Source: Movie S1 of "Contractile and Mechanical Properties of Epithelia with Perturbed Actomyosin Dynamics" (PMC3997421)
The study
The authors study the amnioserosa, an epithelium on the dorsal side of the living Drosophila embryo, during dorsal closure. They cut it with a laser and film it to probe the mechanical properties of cells and tissue, in wild type and in embryos with altered myosin or actin activity.

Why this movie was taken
It is the wild-type example. Cells carry ubiECadGFP (E-cadherin-GFP, shown in white), which marks cell-cell junctions and so outlines the cells. One confocal panel. A pulsed near-infrared laser targets a line of about 20 µm across the apical cortex, spanning 3–4 cells; most cuts in the study run parallel to the anterior-posterior axis, but the orientation and moment of this cut are not stated. Scale bar 10 µm. The printed clock runs from 2.4 s to 102.3 s over 350 frames, about 0.3 s per frame; the caption says 0.4 s.

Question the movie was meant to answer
Do the cell outlines and vertices near the cut, and those further away, change position or shape afterwards, and if so how far and how fast?

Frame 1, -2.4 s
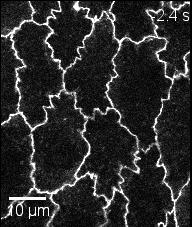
The amnioserosa is a single sheet of large, thin squamous cells that covers the gap on the back of the Drosophila embryo until the flanking epidermis closes over it. E-cadherin binds neighbouring cells together in a continuous belt of adherens junctions, linked through catenins to cortical actin. Work on this tissue has shown that myosin II acts both along these junctions and in a network across each cell's apical surface, where it contracts in pulses and helps pull the epidermis inward. Only the junctions are labelled here, so forces in the actomyosin must be inferred from how the outlines move. Cutting the apical cortex across several cells should reveal the stored tension: recoil speed reflects tension relative to viscous drag, and its spread shows how far cells are mechanically coupled.

The negative clock suggests that the cut is still to come, and the sheet is intact, with every junction continuous and cells roughly 15–30 µm long. Many junctions zigzag while others run smooth or bowed, so junction length exceeds the straight distance between vertices. Those folded stretches are probably not taut along their length, leaving the apical networks as likely carriers of much of the tension, although a still frame cannot measure it.

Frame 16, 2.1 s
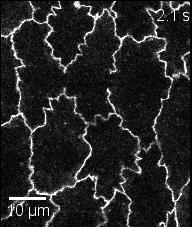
The laser has severed the apical cortex, and the sheet is recoiling from the cut, which shows it was under tension. Within 0.6 s of time zero, two junctions bordering the central cell break, consistent with a cut spanning three cells. Photobleaching may account for part of the initial gap of nearly 3 µm, but bleaching alone would not pull the broken ends apart to just over 4 µm by 2.1 s, roughly 1 µm/s.

Nearby vertices retract in opposite directions, ruling out simple drift: about 1.5 µm below the cut and 0.7 µm above. Vertices a cell length away below move only about 0.5 µm, and those well to the side barely move, so the cells are mechanically coupled but the displacement fades with distance.

The severed junctions keep many of their kinks as they retract. Along with the movement of whole cell borders, this fits the idea that apical actomyosin networks carry much of the load, though the cut hit junctions and cortex together and cannot separate them.

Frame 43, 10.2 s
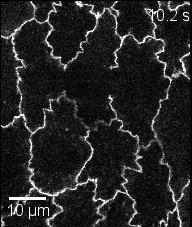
The cut has finished opening: recoil slows and stops by about 8 s, as expected when a tensed viscoelastic sheet spends its stored stress against drag and resistance from intact neighbours. The ends of the right-hand severed junction separate from about 4 to 7 µm, at a little under 1 µm/s until 3.9 s and then ever more slowly until they level off. The left-hand pair reaches only about 5.4 µm, most of it by 6 s, so release is uneven along the cut.

The vertex at the base of the right-hand lower stub retracts a further 1.4 µm, and one a cell length beyond moves just under 1 µm. Cell borders beyond either end of the cut shift about 0.3 µm inward, close to the measurement limit, possibly because the sheet narrows along the cut as it opens across it.

The lower stub bends more, which suggests a slack junction. Junctions flanking the cut below grow fainter, probably by leaving the focal plane, although E-cadherin loss cannot be excluded. No reclosure is visible yet.

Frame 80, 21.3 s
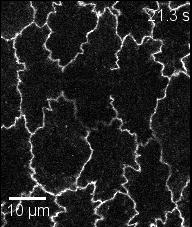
Recoil from the cut has run its course and a slow return has just begun. The ends of the right-hand severed junction stay about 6.8 µm apart and the left-hand pair about 5.4 µm, so the released stress is roughly balanced by resistance from the intact surroundings. Behind them, however, the vertices that anchored each cut junction come back toward each other by about 0.5–0.6 µm, mainly from above. The severed ends remain apart and kinked.

The cells around the cut keep remodelling slowly. Upper-left vertices move about 1 µm toward the cut, and borders beyond its right end shift inward by up to 0.6 µm. Below, vertices a cell or more away slide about 0.8 µm sideways, while the curved border they join becomes more angular. These uneven movements suggest ongoing apical contractility, known to pulse in this tissue, more than passive recoil; an early wound response is possible, but myosin is not visible.

The junctions below the cut fade further, and so does one well to the right of it, which favours loss of focus over local E-cadherin loss.

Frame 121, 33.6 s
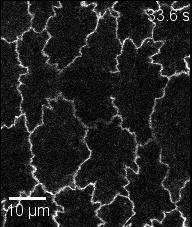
Both sides of the cut now creep clearly back together. The gap between the right-hand severed ends shrinks from about 6.8 to 6 µm, and the left-hand pair closes by a similar amount, from about 5.4 to 4.5 µm. At roughly 0.06–0.07 µm/s this is more than ten times slower than the initial recoil. On the left all of the approach comes from above, and on the right most of it, where the upper stub moves nearly 1 µm. Vertices at the far end of the upper-left cells travel about 1.5 µm the same way, so whole cells shift rather than only the wound margin. The vertex at the base of the right-hand lower stub rises about 0.8 µm, which argues against simple drift. Contraction of surviving or recovering apical actomyosin could draw the sides together, but neighbouring cells' pulses could also push them; no purse-string can be identified without an actin or myosin marker.

The faded border below the cut becomes continuous again, supporting a focus change over E-cadherin loss. Far below, an uncut cell narrows by 0.5–1 µm, consistent with continuing contractility.

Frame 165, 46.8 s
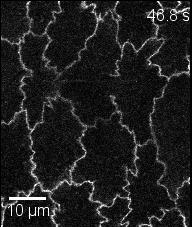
The edges of the cut keep drawing together, and the uncut cells contract alongside. The right-hand severed ends come from about 6 to 5 µm apart, roughly 0.08 µm/s, with the upper stub's tip moving most. The left-hand gap closes faster, from about 4.5 to 3 µm, though a hazy signal between those ends blurs the edges; the vertices behind them converge by almost 1 µm. The haze is too diffuse to call a rebuilt junction.

The intact cell below the left end narrows steadily from about 15.5 to 14 µm because its right border moves inward while its left border stays put; its neighbour on that side widens by over 1 µm. Such exchange suggests apical actomyosin contraction in one cell stretching the next, although active relaxation of the neighbour is also possible. Borders beyond the cut's left end shift about 1 µm inward.

The border just below the cut bows toward it, and a kink already present beside the left lower stub tightens into a small fold. E-cadherin contacts there apparently fold as the apical surface shrinks, again suggesting slack junctions drawn in by the cortex. Partial repair remains plausible, but ordinary pulsing could contribute.

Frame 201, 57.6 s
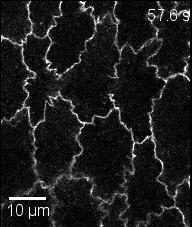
The right side of the cut keeps closing while the left side has nearly stalled. The right-hand severed ends close by nearly 1 µm to about 4 µm apart, at 0.08 µm/s. The left-hand ends stay close to 3 µm apart, although the vertices behind them still converge by about 0.4 µm. Borders beyond the left end move inward by up to 1 µm, and those beyond the right end by about half as much, so the surrounding cells are being drawn in along the cut as well as across it.

The intact cell below the left end goes on contracting, now from both sides, and loses about 1.5 µm of width. This gradual shrinkage fits sustained apical actomyosin contraction, though myosin is not visible.

Between 57.0 and 57.6 s the focal plane jumps, sharpening borders beside the cut and blurring those far below. E-cadherin there was therefore still present, and the cut margin probably lies at a different depth. The left gap still contains only haze, so no junction has visibly been rebuilt. The fold beside the left lower stub is now resolved as a tight zigzag in the border, confirming that this contact really is folded.

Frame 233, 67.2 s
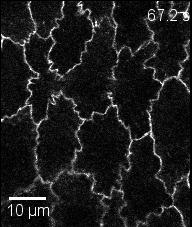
The tissue around the wound is now contracting as a group. Vertices beyond both ends of the cut each move inward by about 0.7–1 µm, and those in the row below rise by nearly as much. The right-hand severed gap narrows by about 1 µm, to 3 µm, at roughly 0.1 µm/s. The left-hand gap changes by no more than 0.3 µm and stays a little under 3 µm, although the vertices behind its ends converge by 0.5 µm. The right gap shrinks proportionally more than the surrounding field, so closure there adds to the general convergence, whereas the left is mainly carried along.

The intact cell below the left end loses another 0.7 µm or so of width. Its right-hand neighbour, which widened earlier, now narrows by a similar amount, mainly as its right border moves inward. Stretch exchanged between these two cells therefore no longer explains the movement. Several cells probably contract their apical actomyosin together, through local wound repair, coincident pulsing or both.

The border beside the left lower stub stays tightly folded, and the tip of the right lower stub now hooks over too, as expected if slack junctions are drawn in by the cortex. Haze in the gaps, thickening on the right, still forms no continuous junction.

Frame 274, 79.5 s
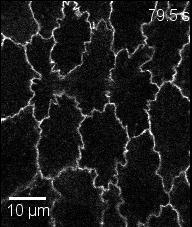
The tissue around the wound keeps converging, but contraction is now patchy and only one side of the cut clearly closes. The right-hand severed ends approach by about 0.5 µm, to about 2.5 µm, at roughly 0.04 µm/s, half the earlier rate or less. The left-hand pair stays stalled a little under 3 µm; its lower margin has blurred, so a small change there could be missed. Haze thickens in the right gap, but no continuous junction spans either one.

The largest movements are away from the edges. Vertices above and beyond the right end travel about 1–2 µm toward the wound, the uppermost furthest, while vertices at the far end of the row below rise by up to 1.5 µm. Within that row, the right-hand cell narrows by about 2 µm in its lower half as the border shared with its left neighbour moves into it; that neighbour stops narrowing and widens there. Exchange of stretch between these two cells is thus plausible again. Such uneven timing fits pulsed apical actomyosin contraction added to any wound response, and argues against passive recoil alone.

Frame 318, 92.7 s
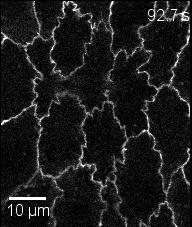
The tissue around the wound keeps converging, but the cut itself has almost stopped closing. The right-hand severed ends come about 0.5 µm closer, leaving roughly 2 µm, at about 0.04 µm/s. The left-hand pair stays a little under 3 µm apart with a blurred lower margin, no measurable change. No continuous E-cadherin junction bridges either gap.

Borders beyond both ends still move inward by 0.4–0.8 µm, and vertices above the right end by slightly more. In the row below, the right-hand cell narrows from both sides by about 1 µm. The cells flanking it widen: its left neighbour gains about 0.7 µm while keeping its outer border fixed, and its right neighbour gains a similar amount. This strengthens the case that one cell's contraction stretches those beside it through shared junctions, probably by pulsed apical actomyosin. Pulsing and wound repair may both contribute to the wider convergence, but E-cadherin alone cannot apportion them.

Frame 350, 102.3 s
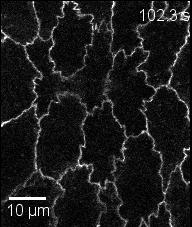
Convergence around the wound is slowing and becoming one-sided, and neither severed junction has visibly been rebuilt. On the right, the gap still measures just under 2 µm. The faint E-cadherin haze in it, which has been building since about 60 s, thickens slightly more. In the last frame it looks like a ragged band linking the two stubs, but across the preceding frames it remains a diffuse patch, wider than a junction and well dimmer than the stubs. Tilted or folded membrane drawn out of focus between the approaching ends would look the same as a junction starting to reassemble. The left gap stays a little under 3 µm and bridged only by haze.

Borders beyond the right end still move inward by about 0.5 µm, but inward movement at the left has largely stalled. In the row below, the right-hand cell stops narrowing; its left border shifts back by 0.2–0.5 µm, and the left cell slides outward with little change in width. Such a pause is expected if apical actomyosin contracts in pulses. The gaps therefore opened within seconds but have closed only partly after 100 s, and sealing is not established.

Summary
The amnioserosa is a thin epithelial sheet whose cells are joined by E-cadherin junctions and pulled on by actomyosin, unlabelled here. The cut severed two junctions around time zero. The sheet recoiled, its severed ends separating at about 1 µm/s, and stopped opening by about 8 s, as expected when stored tension is spent against drag and intact neighbours. The vertices behind the cut were already returning slightly between 10 and 21 s, and the edges then converged at 0.04–0.1 µm/s. The left gap closed mainly before 47 s and stalled; the right kept closing. Borders beyond the left end moved inward from about 21 s and those beyond the right mainly after 47 s.

"Closed only partly" applies to the gaps, not the tissue. The ends of the right-hand severed junction's original span lay about 18 µm apart before the cut, 20–21 µm at 10–21 s and 12 µm at 102 s. Passive elastic recovery would not pass the starting point, so active contraction is likely, by wound repair, natural pulsing or both. At 102 s the right gap was just under 2 µm and filled with diffuse E-cadherin haze, the left a little under 3 µm, so sealing is not established.

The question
Yes: outlines and vertices changed position and shape, most near the cut. The vertex below the right-hand lower stub retracted about 2.7 µm within 10 s, while vertices a cell length beyond moved up to 1.5 µm and those beyond the ends of the cut under 1 µm. The right gap reached about 7 µm and the left about 5.4 µm. Frames from -2.4 to 21.3 s show this clearly.

Speed is answered only partly. The vertices at the ends of the right-hand junction parted by 0.9 µm within the first 0.6 s and took until 2.1 s to part as far again, so the fastest recoil is poorly sampled; single-cell cuts in this tissue recoil at about 13 µm/s in their first 0.1 s (PMC3174941). Ablation or bleaching also removed some junction at once, and the caption's 0.4 s interval would make every speed about a quarter lower. Later shifts, at 33.6–102.3 s, also reached distant cells.

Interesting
1. The region overshoots its original size: borders beyond the two ends of the cut go from about 40 to 31 µm apart, and the tracked field loses about a third of its area between 12 and 102 s. In the paper's uncut wild-type movie (Movie S6), similar-sized regions change by a few per cent in 90 s and never lose more than about 16%. Ordinary pulsing in that embryo is therefore too small, which favours a wound-triggered contraction, but it is one embryo of unmatched stage. Image myosin before and after cuts with and without Rho-kinase inhibition.

2. Neighbours in the row below sometimes trade width (46.8, 79.5 and 92.7 s) and sometimes narrow together (67.2 s). Uncut amnioserosa neighbours with opposite myosin phase help each other change shape and those in phase compete (PMC4656187); the wound may shift that balance. Confidence is moderate because changes are often near 1 µm; track cell areas with apical myosin across many cuts.

3. Severed junctions keep their kinks, while the border running outward from the cut's left end is pulled almost straight by 79.5–102.3 s. Less straight junctions in this tissue carry less tension (PMC6291457), so kinks may be a reserve of contact length, drawn out when cells are stretched. The straightening is clear, its function a guess; cut straight and kinked junctions separately and compare recoil, using depth stacks to exclude tilt.

